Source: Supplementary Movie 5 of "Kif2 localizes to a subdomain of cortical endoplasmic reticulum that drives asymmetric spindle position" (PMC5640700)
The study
The authors use transparent, live embryos of the ascidian Phallusia mammillata to ask how the cell cortex influences astral microtubules and the position of the mitotic spindle during early cleavages.

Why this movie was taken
It is part of the basic description of microtubules in early embryos, with no perturbation mentioned. The paper calls it a 3D rendering of an 8-cell stage embryo; the frames are labelled '8-16 Cell Stage'. Green is Ensconsin::3GFP (Ens::3GFP), a fusion protein that labels all microtubules. The grey image appears to be transmitted light showing cell outlines (not stated). Single panel, with a ruled box edge and x, y, z axes; the value of the ruler ticks is not given. The printed clock (min:sec) runs from 00:00 to 50:30; 102 frames, so about 30 s apart if evenly spaced. 'Posterior' and two white circles are added in the last frame; the paper text available does not explain the circles. The full movie legend was not available.

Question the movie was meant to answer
How are microtubules organised in the different cells of the embryo over this period, and does their arrangement differ between cells or within a cell?

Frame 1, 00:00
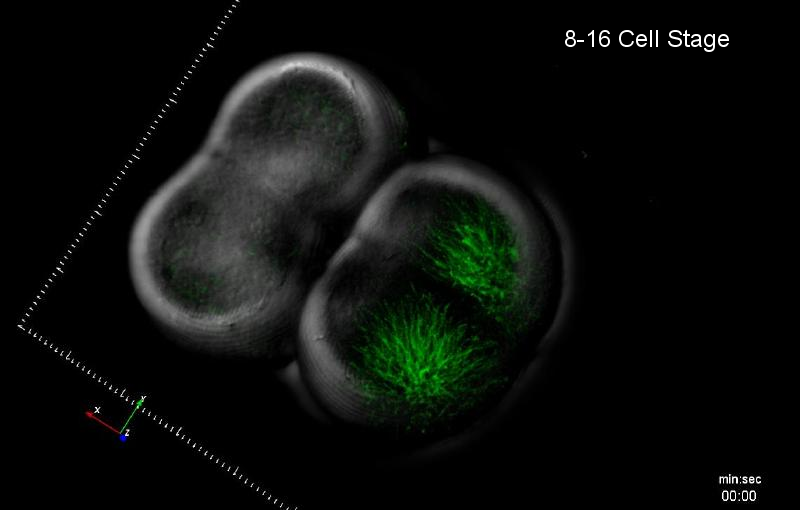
This is an early *Phallusia* embryo, whose large, transparent blastomeres divide on a nearly fixed, bilaterally symmetric plan. In each cell, centrosomes organise microtubules into asters that reach toward the cortex, the actin-rich layer beneath the membrane. Motors and anchors there can pull on microtubules, while contact with the cortex can also alter their growth or stability, so cortical differences can shift a spindle and change daughter sizes. In other ascidian work, the posterior vegetal pair carries a cortical centrosome-attracting body that draws one spindle pole near and makes division unequal. The movie asks whether microtubule organisation differs between or within cells as eight become sixteen.

Four blastomeres are seen here, in two pairs; the others presumably lie at other depths. In one pair, Ens::3GFP shows one large radial array per cell, with long microtubules fanning from an off-centre focus, sparse toward the partner pair. No bipolar spindle is evident, so these cells are probably in interphase, though a spindle seen end-on or out of plane could be missed. The other pair shows only faint specks, which may reflect imaging depth or uneven reporter inheritance rather than a lack of microtubules. Nothing yet identifies which pair is posterior.

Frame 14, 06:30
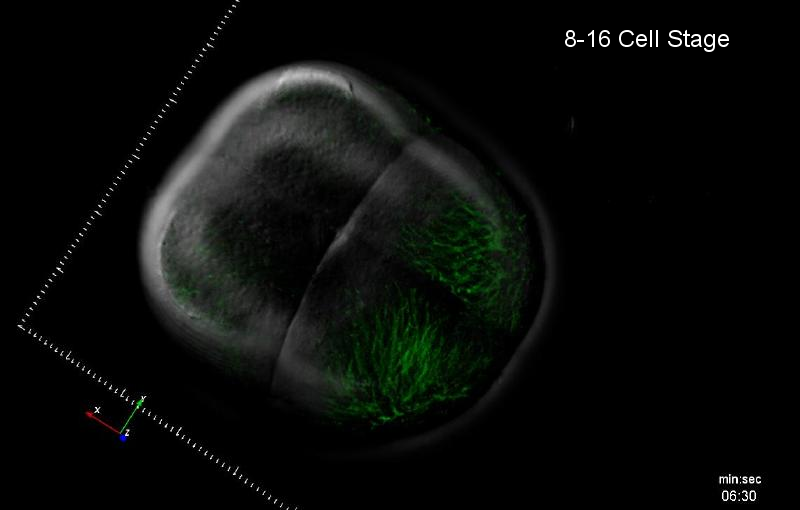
The blastomeres are compacting, spreading against one another as they do between divisions. The cleft between the two pairs closes mostly between about 02:00 and 05:30, leaving a long, straight contact, while the notch within the dim pair smooths into one rounded outline. The likely cause is that adhesion gains over cortical tension once the rounding of the previous mitosis relaxes. That supports an interphase reading, as does the continued absence of a visible spindle.

The asters in the bright pair become more lopsided. In one cell the Ens::3GFP fibres now fan inward from near the outer cortex, with some bending along its margin. In its neighbour they lose their tight focus and spread. The centrosomes may be drawn outward by cortical pulling, or flattening may have carried the arrays and tilted them in the rendering. Their signal falls by about a third, which may mean that the dense asters left from the last division are dispersing, but movement in depth or bleaching could do the same. The other pair still shows only faint, shifting specks, and posterior remains unidentified.

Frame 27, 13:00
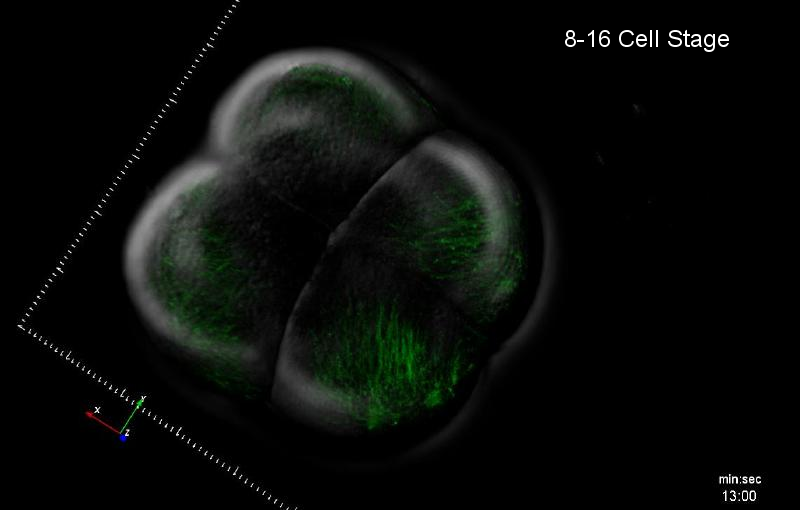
The blastomeres are rounding up again, reversing the earlier compaction, probably because cortical tension is rising as they approach mitosis. In the dim pair, the notch between the two cells returns by about 08:30 and deepens to 13:00 on their earlier boundary, so it is probably not a new cleavage furrow. The bright pair follows more weakly from about 11:00. No bipolar spindle is visible.

The brightest cell now organises its microtubules around two clumps near its outer margin, probably a separated centrosome pair. From about 08:30 a curved bundle of Ens::3GFP fibres runs beside one clump, along the margin toward the boundary with its bright neighbour, and shortens between about 11:30 and 13:00. The neighbour shows a similar curved bundle that condenses to a focus by about 12:30. In other ascidian work such a bundle links one centrosome to the centrosome-attracting body and shortens as it draws the centrosome in. That would fit if this is the posterior vegetal pair, but posterior is not yet marked and ordinary cortical microtubules seen edge-on could look similar. The dim cells do contain microtubules: one develops a clear fan by 10:00, and its partner gains signal beneath its outer cortex by 12:00.

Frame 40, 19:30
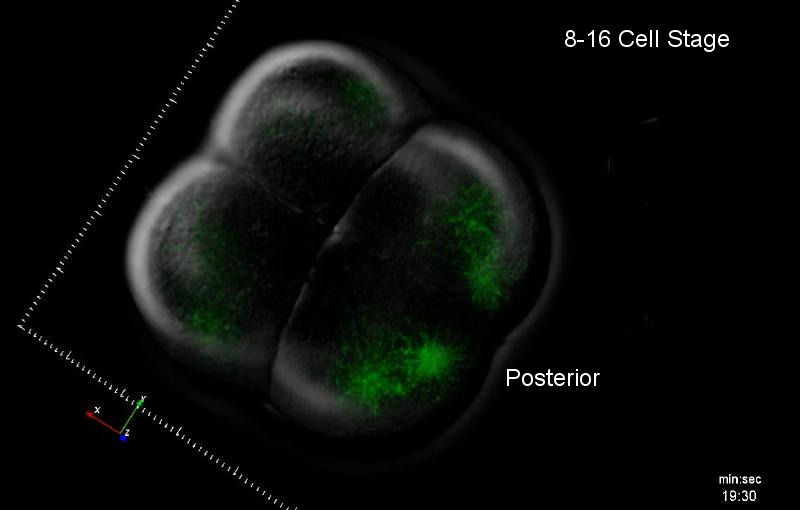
The posterior cells are probably entering mitosis, replacing their long interphase microtubules with two compact asters each. The new "Posterior" label identifies the brighter pair. In its brightest cell, the parallel Ens::3GFP fibres shorten and thin between about 14:00 and 16:00, while the two clumps become radial foci, distinct by 17:30. Rising CDK1 activity probably makes microtubules shorter while centrosomes nucleate more. In human cells it also strips ensconsin from microtubules (PMC5778756), so fading could partly be loss of reporter binding. A bipolar spindle is not yet resolved.

One aster in each posterior cell moves toward the posterior midline. The last of the curved bundle disappears by about 16:30, and the gap between the two cells' nearer foci narrows by about a third between 13:00 and 19:30. The midline aster is also the tighter and brighter of each pair. This is what centrosome attraction by posterior midline cortex would look like if this is the vegetal pair, with the bundle as a possible line of pull; rounding and tilt could contribute. The anterior cells also lose distinct fibres, leaving fainter patches that may be asters.

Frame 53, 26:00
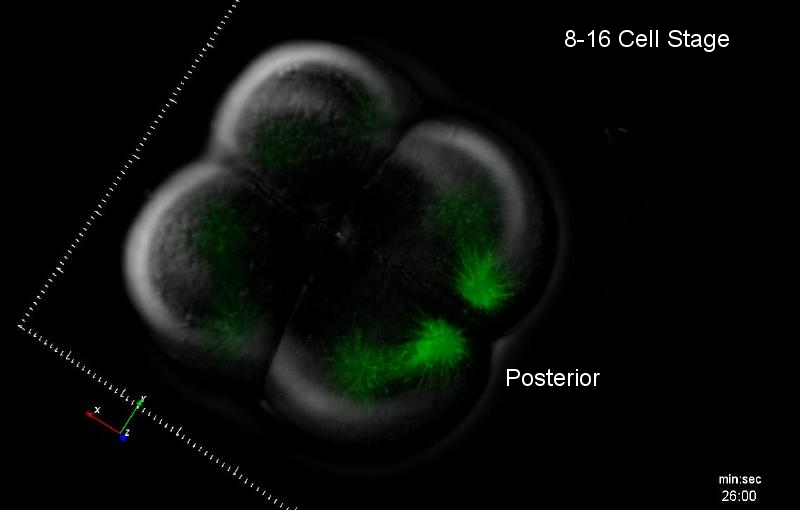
The posterior cells are now in mitosis, each assembling a spindle whose two ends differ markedly. In the brighter cell, Ens::3GFP fibres between the two asters gather from a loose meshwork into a continuous bundle by about 23:00, the first convincing bipolar spindle. Its mirror-image neighbour probably has one too, although its outer half stays diffuse and fades.

In both cells the pole beside the posterior midline grows into a dense, broad aster, about twice as bright as the outer pole by 26:00. The two midline poles draw still closer to each other, and their sides facing the cortex look blunt by 25:00 to 26:00. This strengthens the case for the vegetal pair, with the centrosome-attracting body capturing one pole, though a tilted spindle could exaggerate the difference. In the brighter cell the poles move apart by roughly a fifth up to about 22:30, as the spindle assembles, then hold their spacing. That fits metaphase better than anaphase; chromosomes are unlabelled and no furrow is visible.

The notch between the posterior cells deepens, consistent with mitotic rounding. Anterior cells show only faint, more evenly matched patches, probably spindle poles.

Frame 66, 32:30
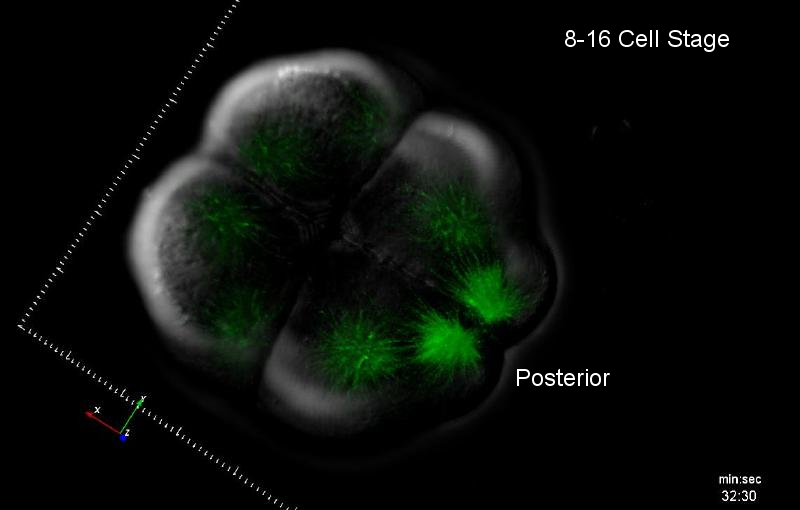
The cells have passed from metaphase-like spindles into anaphase or telophase and are beginning to cleave. In the brighter posterior cell, the Ens::3GFP bundle between the poles loosens from about 27:00 and is largely gone by 29:00, while the weaker outer pole becomes a distinct radial aster. Falling CDK1 activity probably lets astral microtubules lengthen as the spindle comes apart, although chromosomes remain unlabelled.

Each anterior cell likewise resolves two fairly matched asters by about 30:30, supporting the earlier spindle-pole reading and near-synchronous mitotic exit.

The posterior midline asters stay dense and lopsided: long fibres reach into the cell, while the side facing the midline is flattened and short, as expected if cortex captures or limits microtubules there. By 32:30 one posterior cell's outer margin indents between its asters, setting off a small lobe around the midline aster. This is probably an early, unequal furrow; its neighbour and the anterior cells only flatten, and no cell has visibly separated.

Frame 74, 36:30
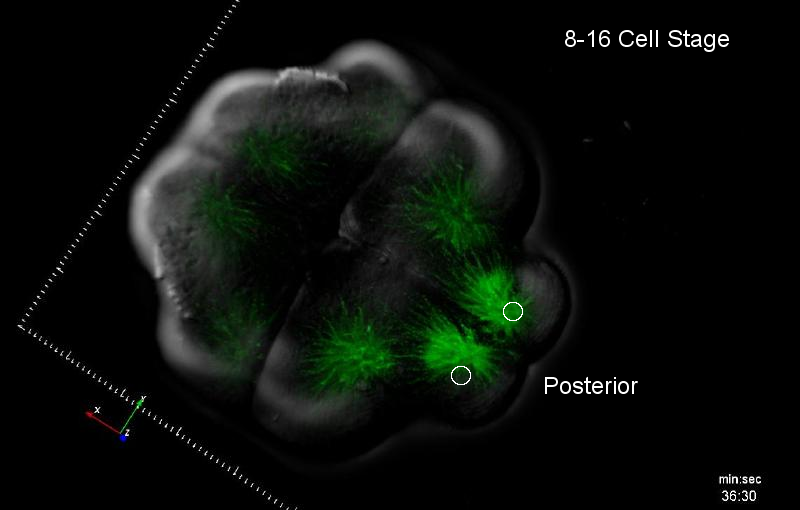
The posterior cells are now cleaving unequally, and furrowing has spread to the anterior cells. Beside the posterior midline, each of the two posterior cells pushes out a small rounded lobe next to its dense aster, as the indentation in its outer margin deepens. At the eight-cell stage only the posterior vegetal pair divides with an off-centre spindle (PMC5319837), so this is probably that pair. Cytokinesis is not visibly complete. Anterior cells go from flattening to clear notches between their own asters by 36:00, with roughened surface there, probably membrane wrinkling as actomyosin contracts. The old notch between the anterior cells grows shallower, perhaps as adhesion begins to regain ground.

Ens::3GFP fibres lengthen around the outer posterior asters, fitting continued mitotic exit. The midline asters send long fibres into the cell but few into the posterior lobe. The circles added from 33:30 lie on or beside these asters. In a companion movie of the study, circles are labelled as centrosome-attracting bodies, a likely meaning here, though these sit inside the lobe rather than on the posterior cortex. Another companion movie shows the kinesin Kif2 on that cortex in early mitosis but nearly gone by cleavage, so it may not explain the fibre-poor lobe now; the aster's off-centre place could.

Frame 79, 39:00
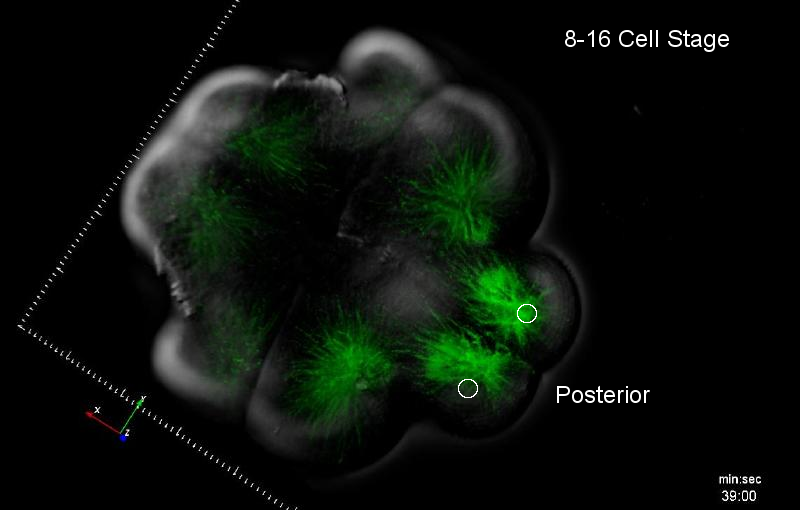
Cytokinesis is advancing in all four visible cells while the asters keep spreading, as expected in late mitotic exit. In the anterior cells, wrinkled furrows cut more steeply between the sister asters, so the outer daughters bulge as rounded lobes. The wrinkling probably reflects membrane gathering over a contracting actomyosin band. The posterior lobes swell slightly around the midline asters, preserving the unequal division; no complete separation can be followed.

Ens::3GFP fibres lengthen most clearly in the outer posterior asters, where long, straight microtubules approach the cortex, and signal across the posterior cells rises by about a third. Low CDK1 activity probably favours this growth, which helps large cells space their centrosomes and nuclei, though restored ensconsin binding could add to the signal. One inner anterior aster changes from radial to fan-shaped by 39:00, converging near the anterior midline and opening inward. Cortical pulling could shift its centrosome, but tilt could look similar.

The midline asters remain dense and lopsided, with the longest fibres pointing away from the posterior cortex. One circle overlaps bright microtubules and the other lies just outside them, so the circles do not mark the same microtubule feature in the two sister cells.

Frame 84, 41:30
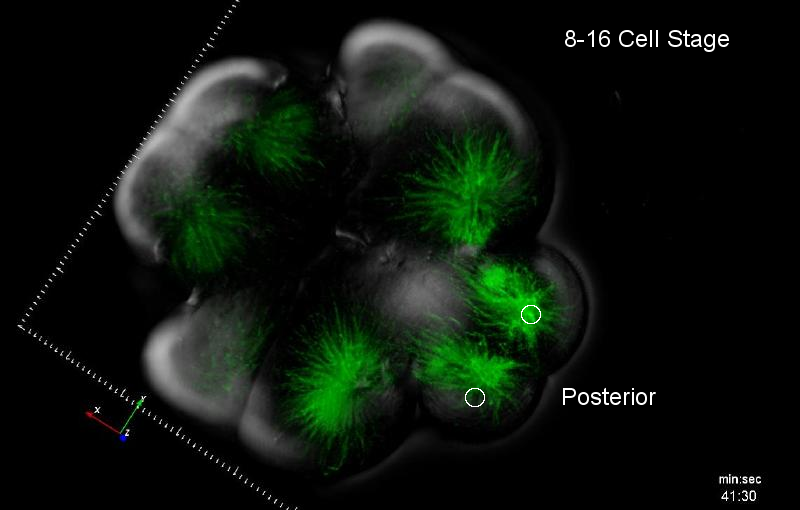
The embryo is finishing cytokinesis, and its large daughters are rebuilding interphase-like microtubule arrays. In the anterior cells, the wrinkled furrow membrane abruptly gives way to deep, dark clefts between 40:30 and 41:00, probably as contracting furrows draw the surface inward out of view. Their sister lobes now look nearly separate, though abscission cannot be judged.

The inner anterior asters brighten and become denser, while the larger posterior daughters extend longer Ens::3GFP fibres toward their outer cortex. In one of these, fibres gather into a tapered bundle aimed at its small sister, beside a small dense spot. This is probably central-spindle microtubules squeezed by the furrow toward a midbody.

In that small posterior cell, the midline aster resolves into a star-like focus near the cortex and a rounder clump deeper inside. The clump could be a separating centrosome or more spindle remnant. Its mirror partner loosens into roughly parallel fibres, so the two sides now match less well. One circle lies on the star-like focus, the other on fibre-poor cytoplasm.

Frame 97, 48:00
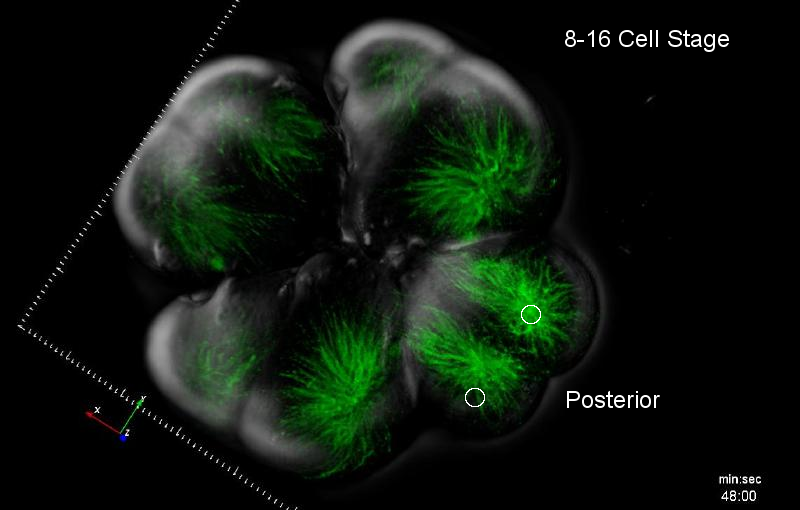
The daughters are settling into interphase: their cleavage-stage microtubules disperse while neighbouring cells re-adhere. In one large posterior cell, the tapered Ens::3GFP bundle aimed at its small sister thins to a narrow strand by about 46:00, ending on a straight, lengthening contact between the sisters. By 48:00 a small bright patch remains on that contact. A similar patch brightens from about 46:00 on one inner anterior daughter, at the cleft facing its outer sister, and a fainter one lies between the other posterior sisters. These are probably midbody remnants, where the furrow squeezed the central spindle. The new contacts suggest that cortical tension is falling and adhesion is regaining ground.

In the small sister, the inner clump frays into nearly parallel fibres by about 45:00, favouring spindle remnant over a separating centrosome. Both small posterior cells send their longest fibres inward, with shorter or fewer facing the posterior cortex. The bias thus outlasts mitosis, but in one of the two the posterior fibres have lengthened since 41:30, so it is easing there. Local cortical control could sustain it, as could an off-centre centrosome.

The inner anterior asters open into fans, and their dim outer sisters gain a visible fibre meshwork, probably interphase regrowth, though movement into view could contribute.

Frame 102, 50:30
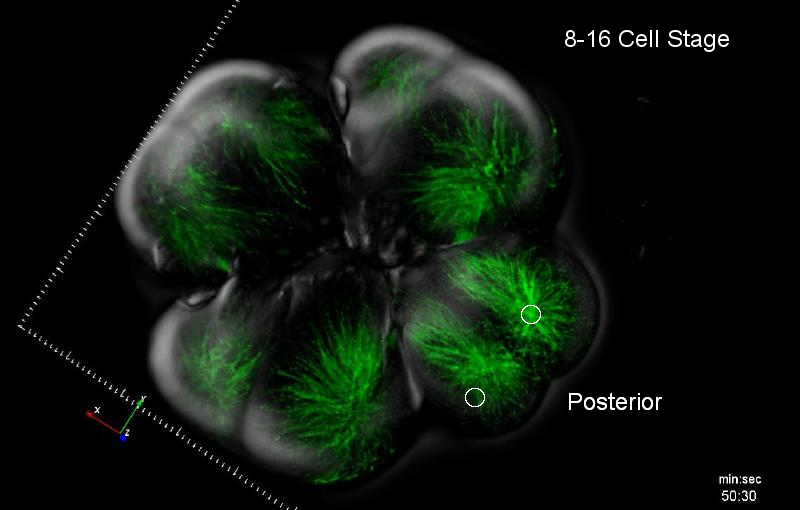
The embryo stays in early interphase as its daughters redistribute their microtubules; no new spindle or furrow appears. In one large posterior cell, the broad aster gradually loses its even radial form. Ens::3GFP fibres thin around its former centre, leaving a dense fan reaching toward the embryo's middle and sparser, straight fibres toward the outer cortex. Its centrosome pair may be beginning to separate, as happens before the next division, but cortical pulling or tilt could produce the same pattern. The fan draws away from the contact with the small sister, where the bright patch stays behind as a compact spot. The spot on the inner anterior daughter also persists, as expected of midbody remnants that outlast the rest of the central spindle. The inner anterior fans become looser with long single fibres, while an outer anterior daughter's meshwork sharpens slightly. Cell contacts barely change.

Both small posterior cells keep their bias: long fibres point inward, and those facing the posterior cortex are shorter or fewer. Persistence well after cleavage is consistent with lasting local control, perhaps at the centrosome-attracting body. Without a cortical marker or perturbation, however, this movie cannot separate cortical control of microtubule growth from an off-centre centrosome.

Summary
Each blastomere uses centrosome-nucleated microtubules to span its cytoplasm and build a spindle, while the cortex probably helps position these arrays. At 00:00 the posterior cells show broad, interphase-like asters. The visible cells press together by 06:30, then round up from about 08:30, probably as cortical tension rises before mitosis. Meanwhile a curved microtubule bundle runs from near one centrosomal focus toward the posterior midline and shortens (08:30 to 16:00), and one focus per posterior cell moves toward that midline by 19:30. Long Ens::3GFP fibres give way to two compact asters, and a spindle is convincing by 23:00. Around 27:00 to 29:00 the spindle bundle disperses, and outer asters then enlarge, fitting mitotic exit. An unequal posterior furrow appears by 32:30, identifying these as probably the vegetal pair, and anterior furrows by 36:00. By 41:30 the four visible cells have nearly become eight, including two small posterior cells. To 50:30 interphase arrays spread, probable midbody spots remain between sisters, and the small cells keep lopsided microtubules.

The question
The movie answers partly. Microtubules cycle from broad interphase arrays (00:00) to paired asters and spindles (19:30 to 26:00), then to large asters (32:30 to 50:30). Their arrangement differs between cells: in posterior spindles the midline pole is about twice as bright as the outer one at 26:00, whereas the anterior pairs are more evenly matched (32:30). It also differs within cells: midline asters send long fibres inward but fewer or shorter ones toward the posterior cortex (32:30 to 50:30). Brightness is less reliable because depth and reporter inheritance may differ, and CDK1 can release ensconsin from microtubules, as in human cells (PMC5778756). The cause remains open: nothing labels the cortex and tilt was not excluded. The circles, which a companion movie labels as centrosome-attracting bodies, match the two sister cells differently.

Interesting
First, the midline pole looks denser than its sister within the same posterior spindle (26:00 to 32:30). It could nucleate more microtubules, or the cortex could stabilise or bundle them. A companion EB3 movie shows a similar difference at anaphase, but in its anterior spindles too, so depth may contribute. Depth-corrected imaging of γ-tubulin and EB comets, with ablation of the centrosome-attracting body, would test this.

Second, the small posterior cells keep sparse microtubules toward the posterior cortex into interphase (41:30 to 50:30), though in one of them these fibres lengthen. Local cortex may promote shortening, or the centrosome may simply sit off-centre. In companion movies the depolymerising kinesin Kif2 occupies this cortex before and early in mitosis and leaves by cleavage, so when it returns matters. Comet tracking beside labelled Kif2, before and after moving the centrosome, could separate these.

Third, a curved bundle shortens while a centrosomal focus nears the posterior midline in each posterior cell (08:30 to 19:30). It may be a line of pull between cortex and centrosome, or cortical microtubules carried along by rounding. The movement is clear, its cause inferred. Cutting the bundle with a laser, or inhibiting dynein, and watching whether the focus stops would test it.

